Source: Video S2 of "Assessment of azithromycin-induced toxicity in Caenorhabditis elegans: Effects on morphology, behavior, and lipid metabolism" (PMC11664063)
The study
The authors grow wild-type (N2) C. elegans from embryo to the L4 stage for 48 hours on agar plates whose OP50 E. coli food is mixed with the antibiotic azithromycin, then examine body size, movement, feeding, response to an odorant, fat content and reproduction.

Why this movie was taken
It belongs to the pharyngeal pumping assay, used as a measure of food intake. Washed L4 worms were put on freshly seeded plates, given 30 minutes to settle, and recorded for 10 seconds under a stereo zoom microscope at 8x. Four panels in a row, left to right: OP50 (bacteria only, control), DMSO (solvent control), 0.0038 and 0.00038 (azithromycin, mg/ml). Images are transmitted light with no fluorescent marker. An on-screen box gives strain N2, 15 worms per group, 8x; the methods say at least 20 worms per group. No clock or scale bar is visible in the frames supplied, many frames are repeats, and playback speed is not stated. The slide heading is the authors' claim, not an observation.

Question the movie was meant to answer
Does feeding activity differ between worms in the four conditions?

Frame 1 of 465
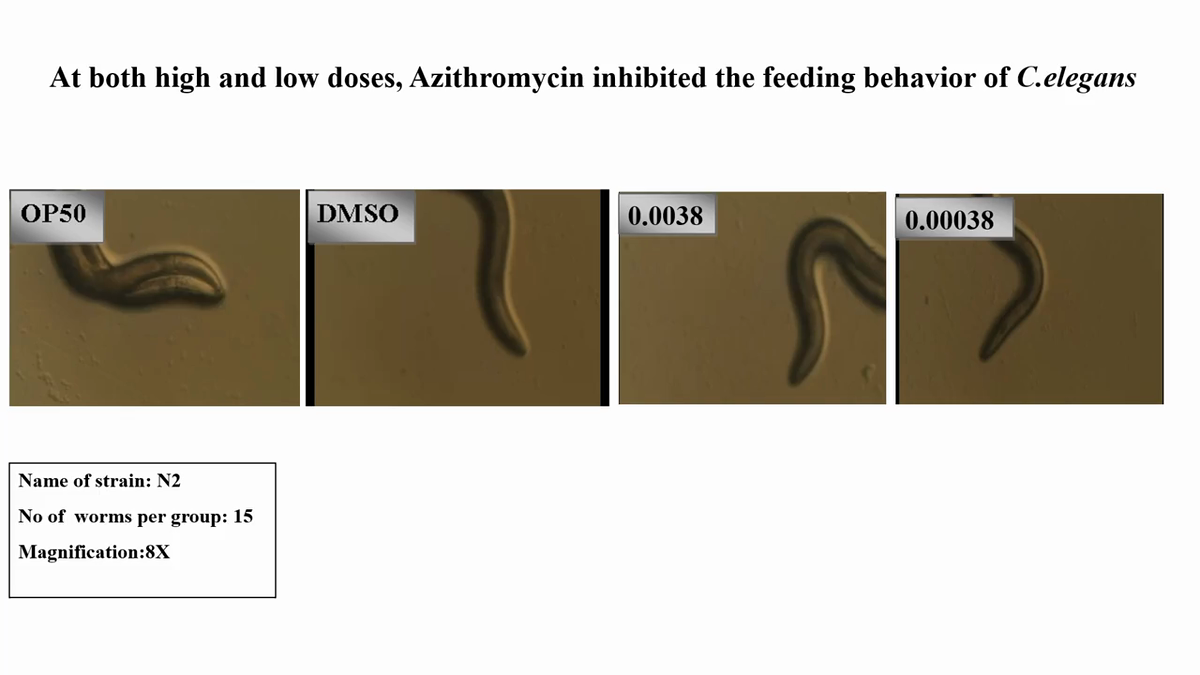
Each worm feeds with its pharynx, a muscular tube in the head that sucks in bacteria, traps them and crushes them in the grinder of the terminal bulb before passing them to the intestine. From other work, the muscle contracts rhythmically by itself, but the cholinergic MC neurons drive fast pumping, M3 speeds relaxation, M4 drives isthmus peristalsis, and serotonin, largely from NSM, raises the rate on food to roughly 200 or more pumps per minute. The assay asks whether growth on azithromycin slows this pump. The drug blocks bacterial ribosomes, so it could act through altered food or, possibly, through the worm's mitochondrial ribosomes, nerve or muscle; pumping rate alone cannot separate these routes.

At this moment the animals hold smooth body bends, deepest in the 0.0038 panel, which fits body-wall muscle contracting on one side and relaxing on the other. The free tapered ends are probably heads. The OP50 panel holds two bodies lying side by side with their tips together, parted by a seam; each is paler toward the tip, where the pharynx should lie, and darker behind, where the intestine should begin. In the 0.0038 panel a second body also lies against the worm's rear. No grinder is clearly resolved. A pump lasts a fraction of a second, so this single instant cannot show feeding rate, and one or two worms per condition cannot establish the heading's claim.

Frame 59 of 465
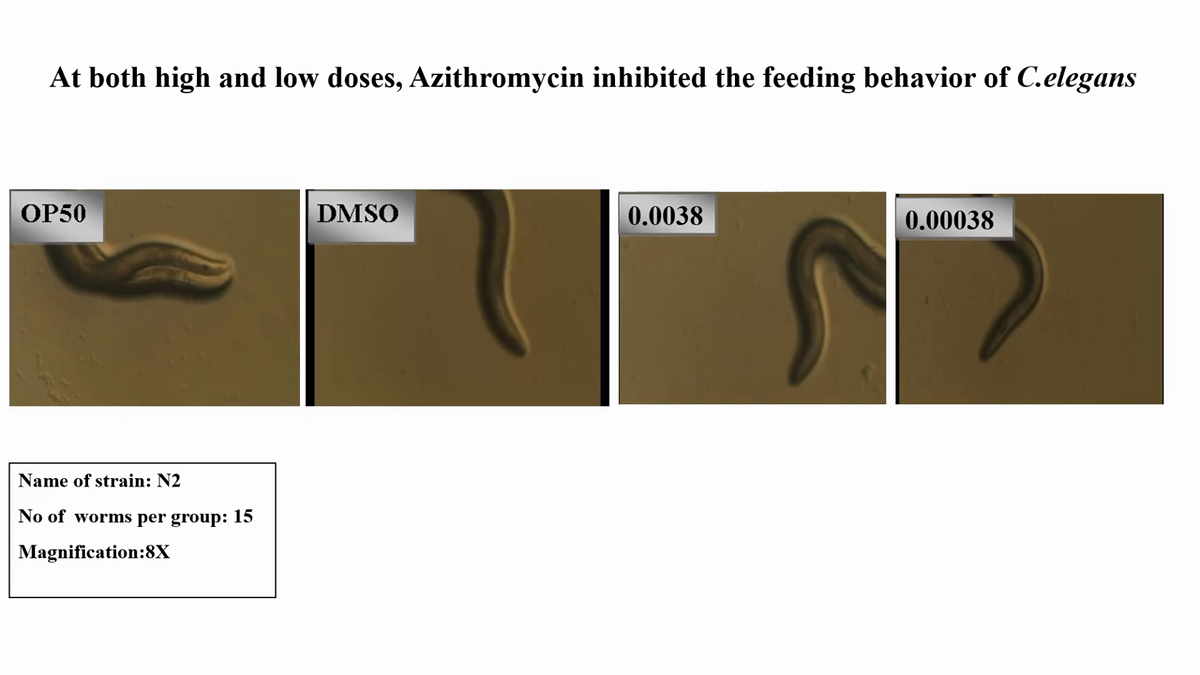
The control animals are moving their heads, probably exploring their food: two tapered tips lie side by side, straighten and bend together, then part widely as one flicks up while the other bends down, and close together again. The bodies behind hardly advance. In other work, such head swings come from neck muscles driven by motor neurons such as RMD and SMD, separately from the pharyngeal pump, so they show an active neuromuscular system, not feeding rate.

Both tips carry the same internal pattern, a clear front region and, about two body widths back, a cross-band where darker tissue begins. That fits pharynx followed by intestine in each, so these are probably the heads of two worms rather than the two ends of one folded worm. A dark spot lies about one body width behind the upper tip, sometimes as a faint streak and mostly as a round dot. It could be the lumen of the anterior pharynx, since the grinder should lie farther back, but no pump cycle can be followed.

The DMSO and both azithromycin worms keep exactly the same posture. Because the solvent control is equally still, these panels are probably paused clips, so their stillness is no evidence of drug-induced inhibition.

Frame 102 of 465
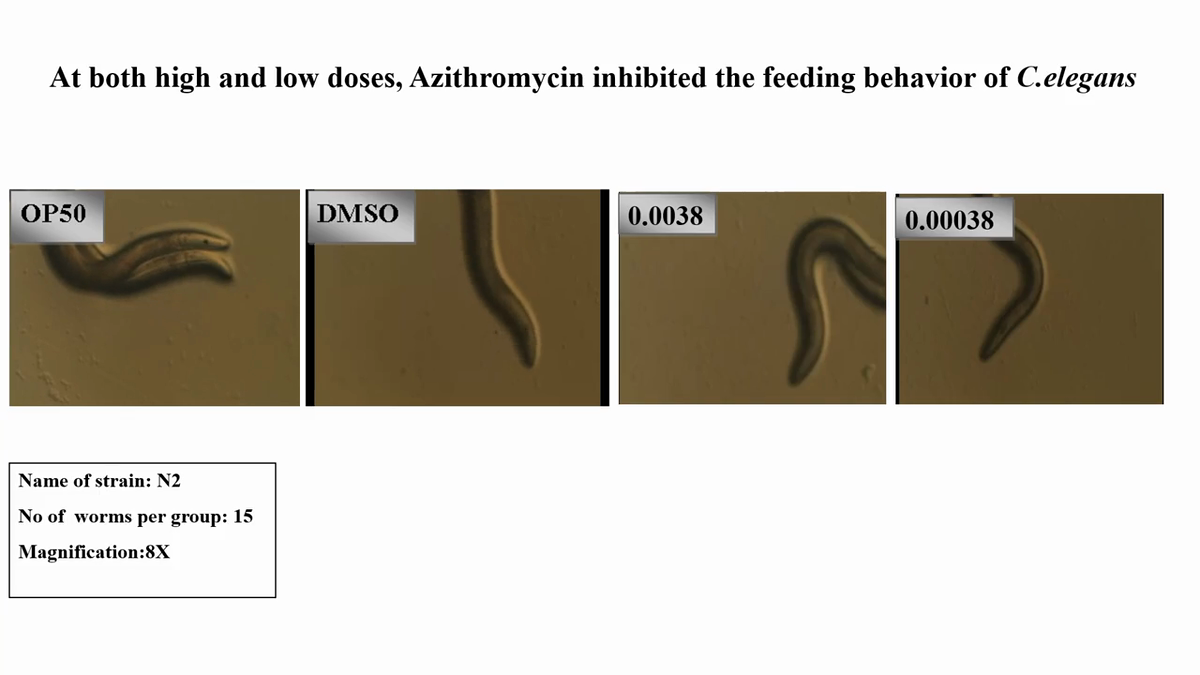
The control animals are still swinging their heads by neck muscle bending. The two OP50 tips first curl upward together, then straighten and part, the lower one bending down. That independent bending, with the same clear front region and darker tissue behind in each, supports two worms side by side. The dark spot in the upper head travels with the tissue, so it is probably internal. It sits only about one body width behind the tip, though, which seems too close for the grinder; the lumen of the anterior pharynx is more likely, and it shows no countable opening and closing.

The OP50 posture then holds unchanged, and soon afterward the DMSO worm begins to move: its body changes from a single arc to a shallow S and its body advances by just under half a body width. This fits forward crawling driven by alternating dorsal and ventral muscle contraction, with the tip probably the head. The handover strengthens the view that the clips play one after another, so the unmoving azithromycin worms probably await their turn. No pumping rate can be compared yet.

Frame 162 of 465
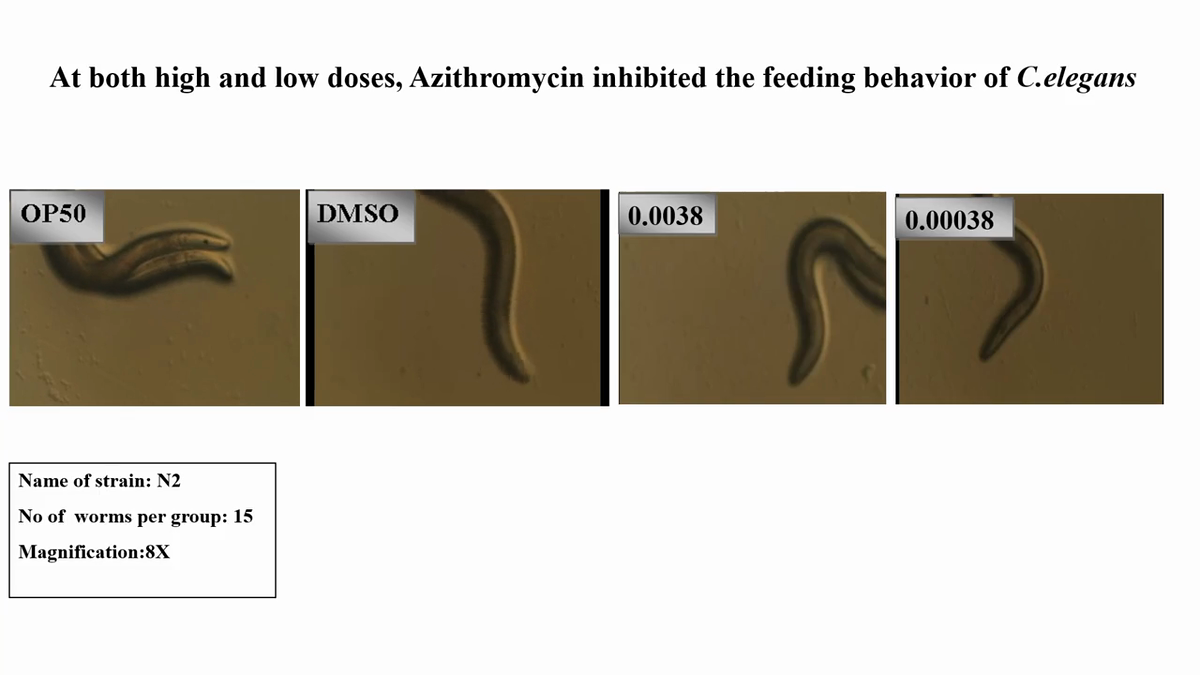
The DMSO worm is passing a bending wave backward along its body, which strengthens the case that its free tip is the head. The tip curls to one side, almost pauses, then swings back past straight. The bend this creates does not stay at the tip but shifts toward the midbody. In other work, forward waves start at the head and are relayed by B-type cholinergic motor neurons and stretch feedback, while GABAergic D-type neurons relax the opposite muscle.

The worm moves forward by only about one body width while the bend travels about four body widths along it. Most of the wave is therefore lost as slip against the agar, and the movement combines weak crawling with a foraging-like head swing, perhaps dwelling on food.

Its bending muscles are working, but these are not the pharyngeal muscles. No grinder cycle is resolved inside the head, so pumping cannot be counted. The OP50 and azithromycin animals keep fixed postures, as expected if their clips are paused, and give no new drug comparison.

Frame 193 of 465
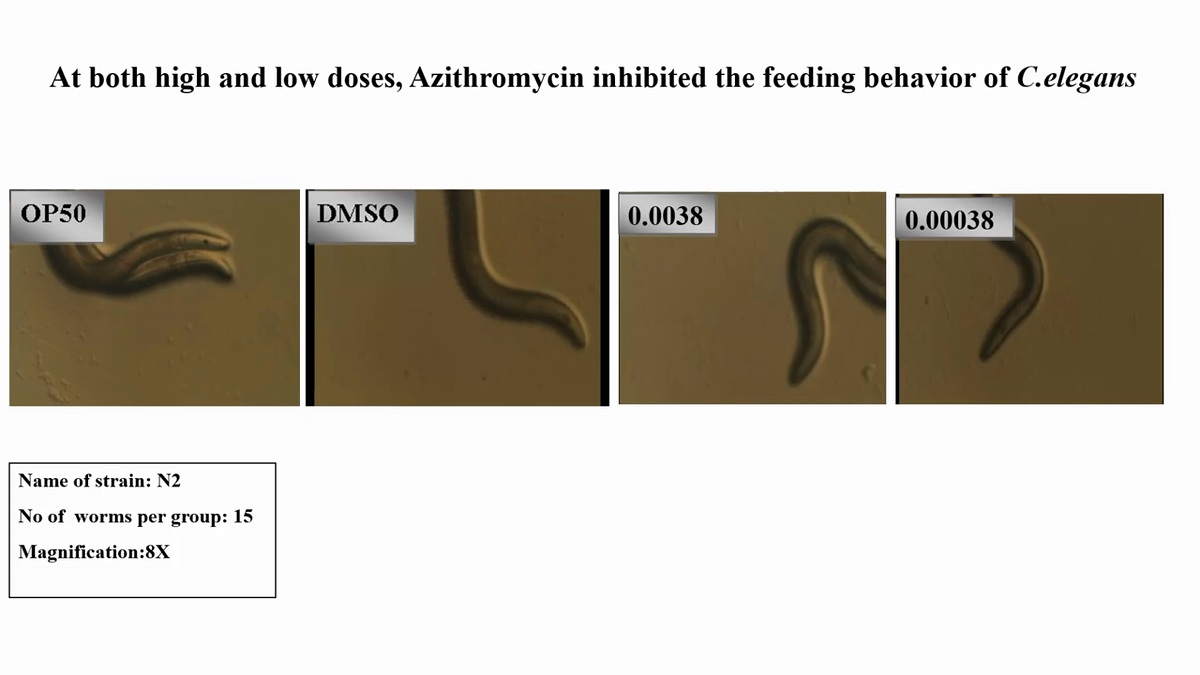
The DMSO worm first swings its head and then pushes forward with a stronger body wave. The head swings sideways until the front of the body turns almost at a right angle. During this swing the body gains no ground; only afterward does the head extend past the turn, with an advance of roughly two-thirds of a body width, before it curls back the other way. The turn passes tailward along the worm, as expected when body-wall muscles push against the surface. It does not stay put on the agar, however: measured against a stationary mark it drifts tailward by more than one body width, so much of the wave still slips.

The return curl at the tip probably starts the next half-wave, as opposing neck muscles take over. While the head is turned, a dark spot shows inside it about one body width behind the tip and travels with the tissue. Its position resembles that of the spot in the OP50 head, so it is probably a real part of the anterior pharynx that head rotation or focus brings into view. It shows no countable cycle. The other three panels hold the same posture and add no drug comparison.

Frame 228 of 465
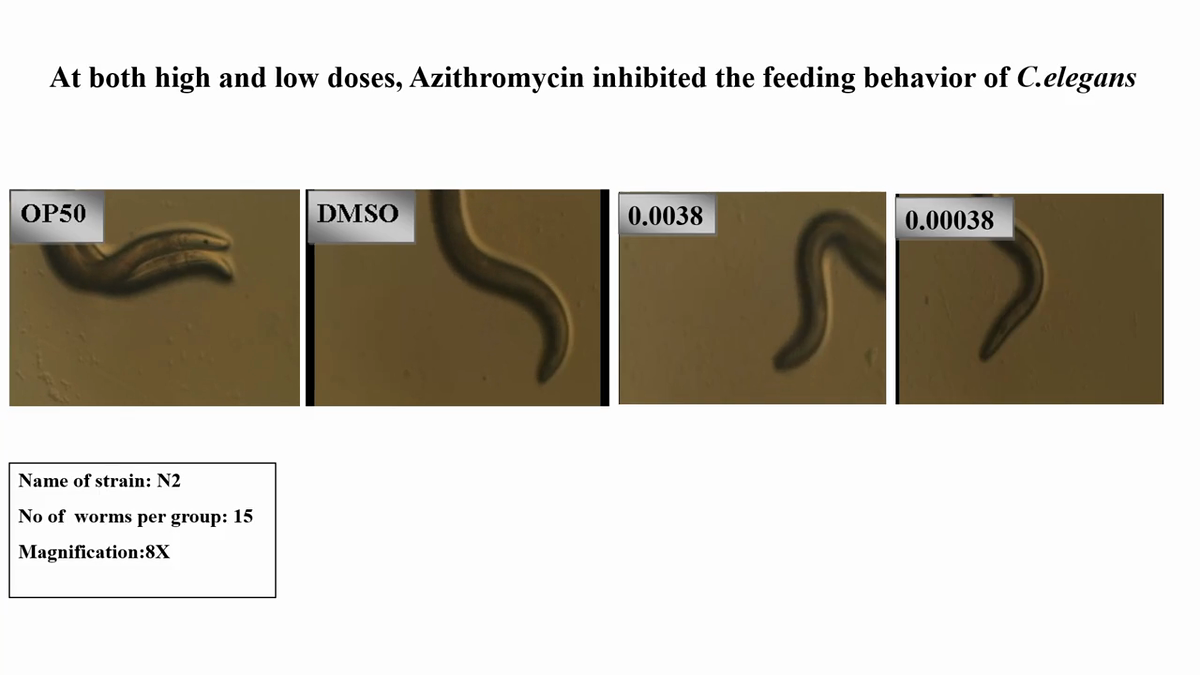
The DMSO worm completes the next half-wave of its crawl: the small curl at its head grows into a full bend opposite to the turn behind it, giving the front of the body an S shape. This supports the earlier guess that the opposing neck muscles were taking over. The new bend stays nearly fixed on the agar while the head extends past it, and the body advances about three-quarters of a body width. The older turn opens and shifts tailward by more than one body width, so grip at the front is combined with slip farther back. The animal then holds exactly this posture, so its clip has probably ended.

Soon after, the 0.0038 azithromycin worm starts to move. Its free tip, probably the head, swings outward, bending the neck away from the trailing body. A slight shift toward the tail at the end is mostly the plate moving, because a mark on the agar shifts by the same amount as the tip. Its neck muscles and their motor neurons therefore still work, and its earlier stillness was probably a paused clip, not paralysis.

This says nothing yet about feeding: neck and pharyngeal muscles are driven separately, and no grinder movement is resolved. The OP50 and 0.00038 animals remain unchanged.

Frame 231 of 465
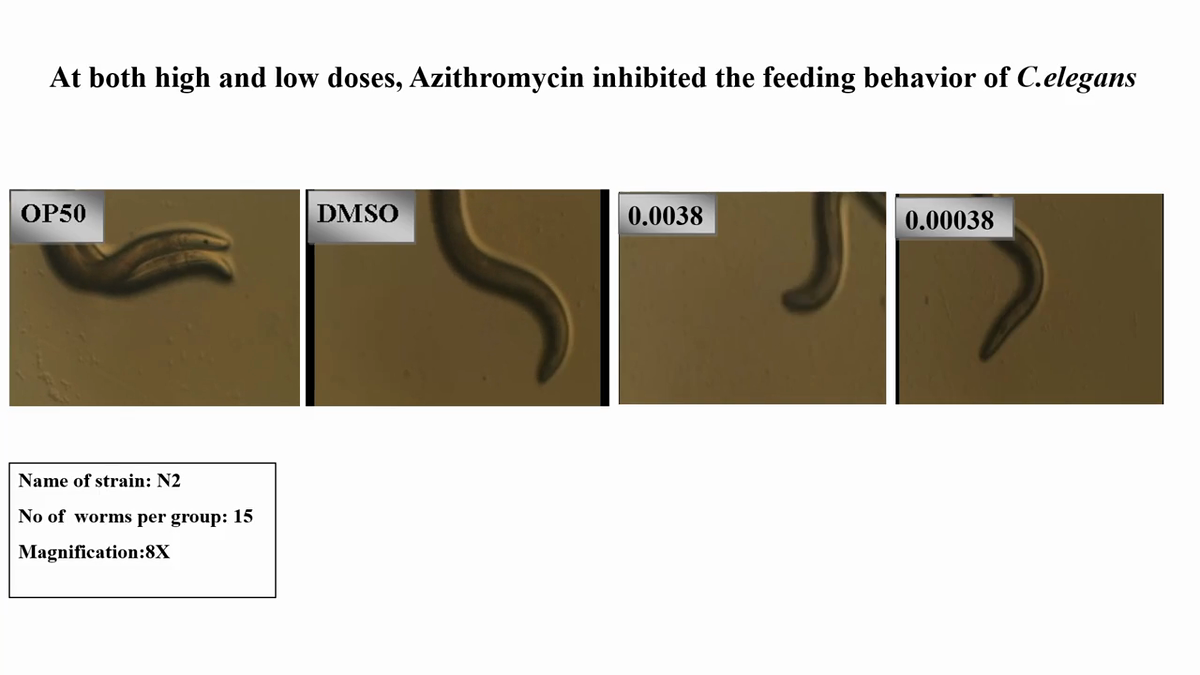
The 0.0038 azithromycin worm bends its head further to one side: the tip, which pointed obliquely, now hooks almost at a right angle to the neck. Neck muscles on the inside of the hook are probably shortening while the opposite ones relax, so this is a deeper version of the head swing already under way.

The worm also seems to back up sharply, with its deep rear bend leaving the view, but a faint mark on the agar shifts about as far in nearly the same direction. Most of that displacement is therefore probably the plate being repositioned, not a reversal, which in other work is driven by the AVA command neurons and A-type motor neurons. Against the mark, the tip draws back only slightly, about what the curl itself could produce.

The treated animal can make a quick, strong neck bend, but no grinder movement is resolved, so its pumping remains unknown. The other three animals hold their postures.

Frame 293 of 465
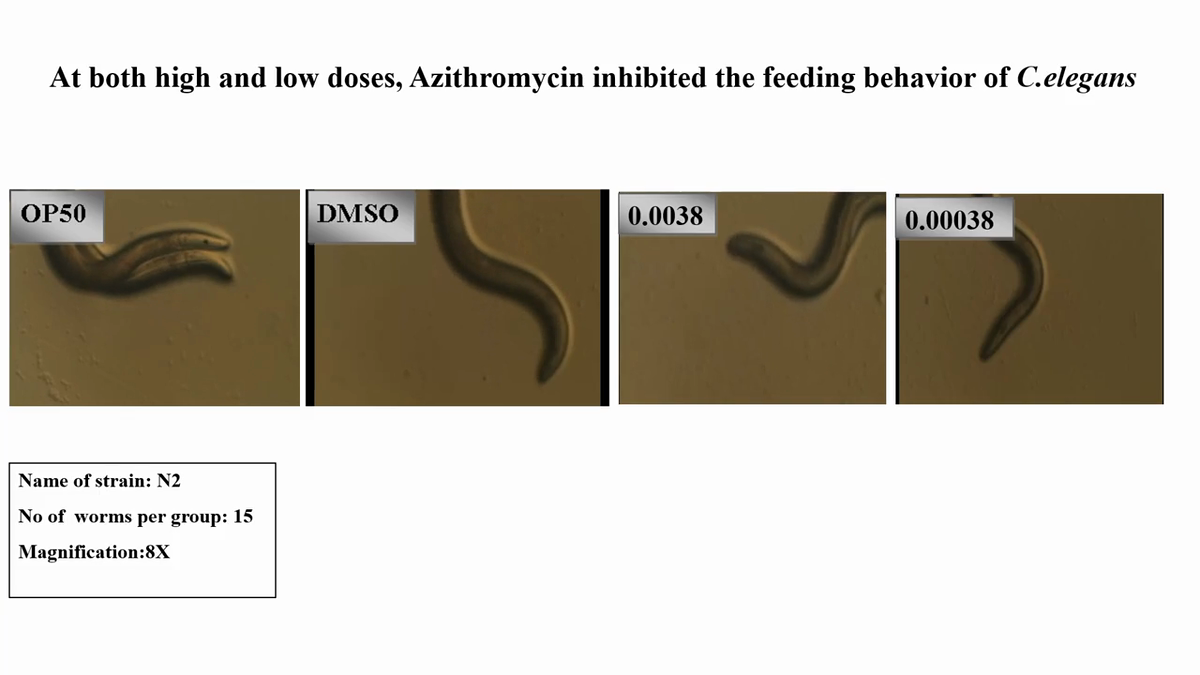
The 0.0038 azithromycin worm turns its neck hook into a forward crawling wave. After little change at first, its head curls further until the front of the body forms a J, then it extends and swings outward as the bend opens. With a mark on the agar staying put, the bend also stays nearly fixed while the body advances past it by about two body widths, so the bend is travelling tailward along the animal with little slip. The tip now turns slightly the opposite way, probably as the opposing neck muscles begin the next half-wave.

Farther back, a tapered second body comes into view, lying along the worm's trailing part and moving forward with it. It is either another worm or this animal's own tail, and contact with it could influence the crawl.

The sequence resembles that of the DMSO worm and further weakens the idea of a reversal. The treated worm can therefore propagate a bend, although its speed cannot be compared fairly without a known playback rate. Faint dark marks lie in the head, but no grinder cycle can be followed, so feeding remains unmeasured. The other three animals hold their postures.

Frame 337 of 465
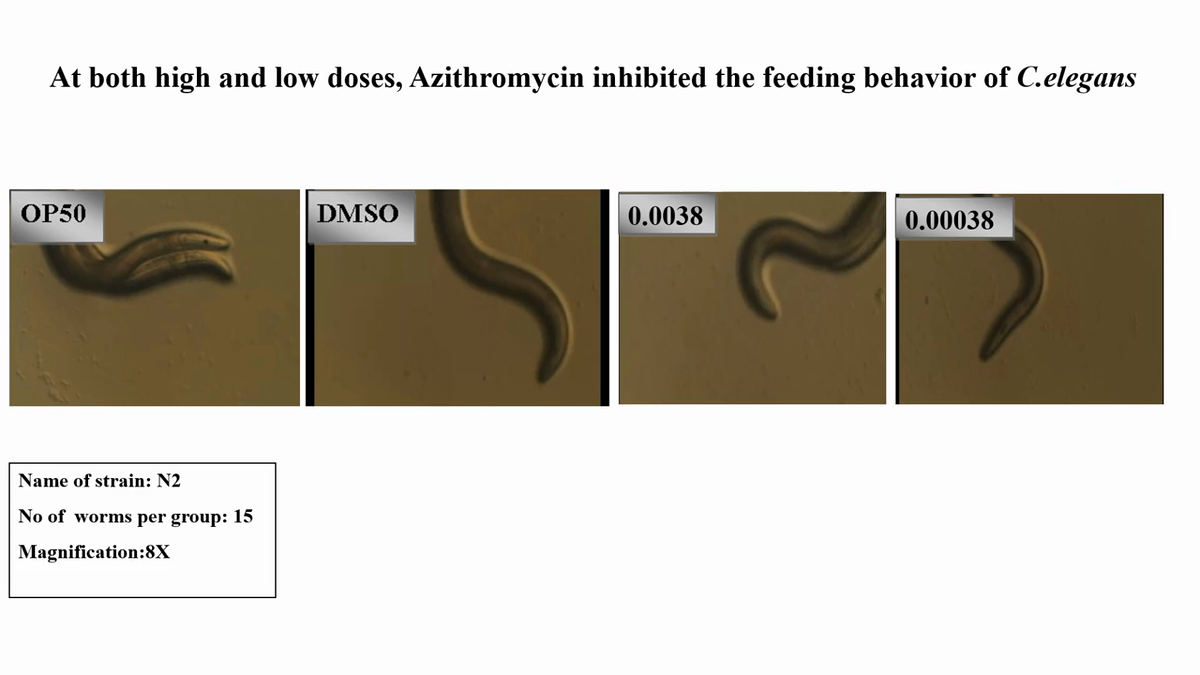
The 0.0038 azithromycin worm completes the opposite half-wave of its crawl, which supports the earlier guess that its opposing neck muscles were taking over. The slight turn at its tip deepens quickly into a hook, nearly pauses, then grows more slowly into a broad bend as more of the head and neck extends past it. The older, opposite bend grows shallower and moves tailward, leaving the front of the body S-shaped. Some of that shift is slip, because the new bend drifts slightly the same way, yet the body still gains between one and two body widths of ground. The tapered second body stays pressed along the trailing part.

In this treated animal, then, both sides of the neck musculature can contract in turn, and bends still pass along the body, as in the DMSO worm. That argues against gross paralysis but does not exclude a milder motor defect. The head interior is too indistinct to follow a grinder, so pumping remains uncounted. The other three animals hold their postures, consistent with paused clips.

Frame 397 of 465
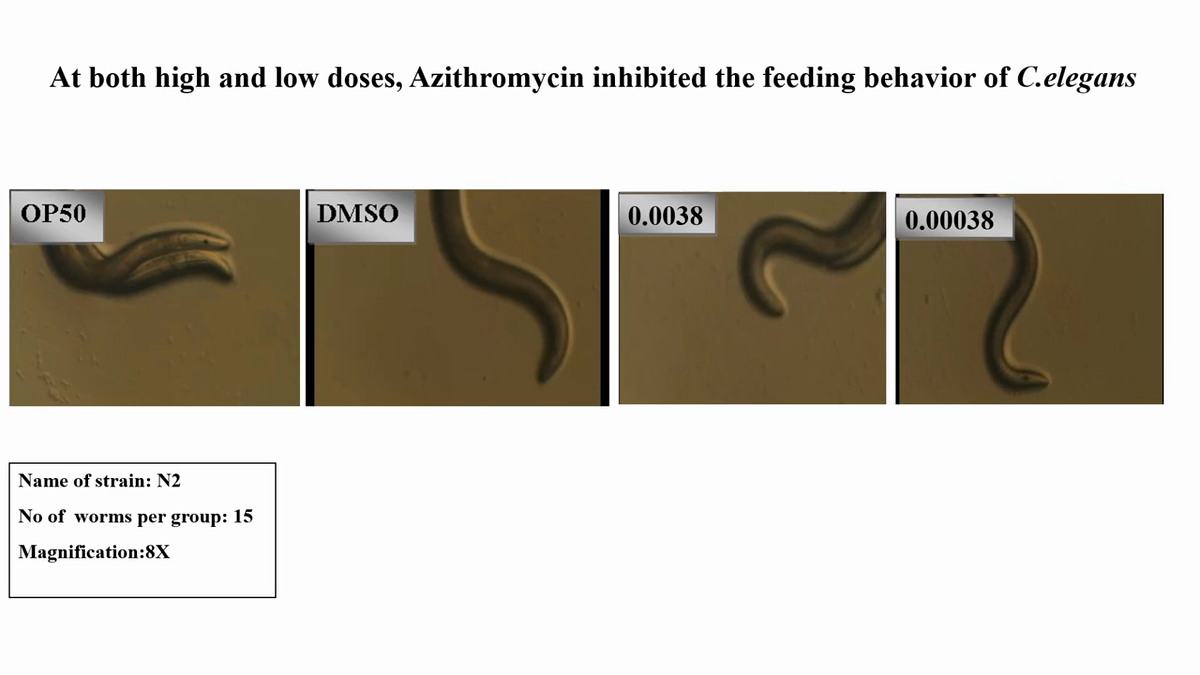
The 0.00038 azithromycin worm has begun to crawl forward, so its earlier stillness was probably a paused clip too. Its head first pushes ahead and straightens, then swings through to the other side and hooks almost at a right angle, leaving the front of the body S-shaped. The worm advances about two body widths while a mark on the agar stays put and the older bend barely moves, so that bend is passing tailward along the animal with little slip. The leading end is therefore probably the head, and control of the neck has passed from one muscle side to the other.

A dark spot lies inside the head, faint at first and clear as the head hooks, one to one and a half body widths behind the tip. It resembles the spots in the OP50 and DMSO heads, so it is probably the same anterior pharyngeal structure, perhaps its lumen, and it seems too far forward for the grinder. Its clarity may change with head rotation or focus, and it shows no countable cycle.

The 0.0038 worm curls its tip slightly more, then holds still, as do both controls. At least one animal in every condition has now moved, but none has given a pumping rate.

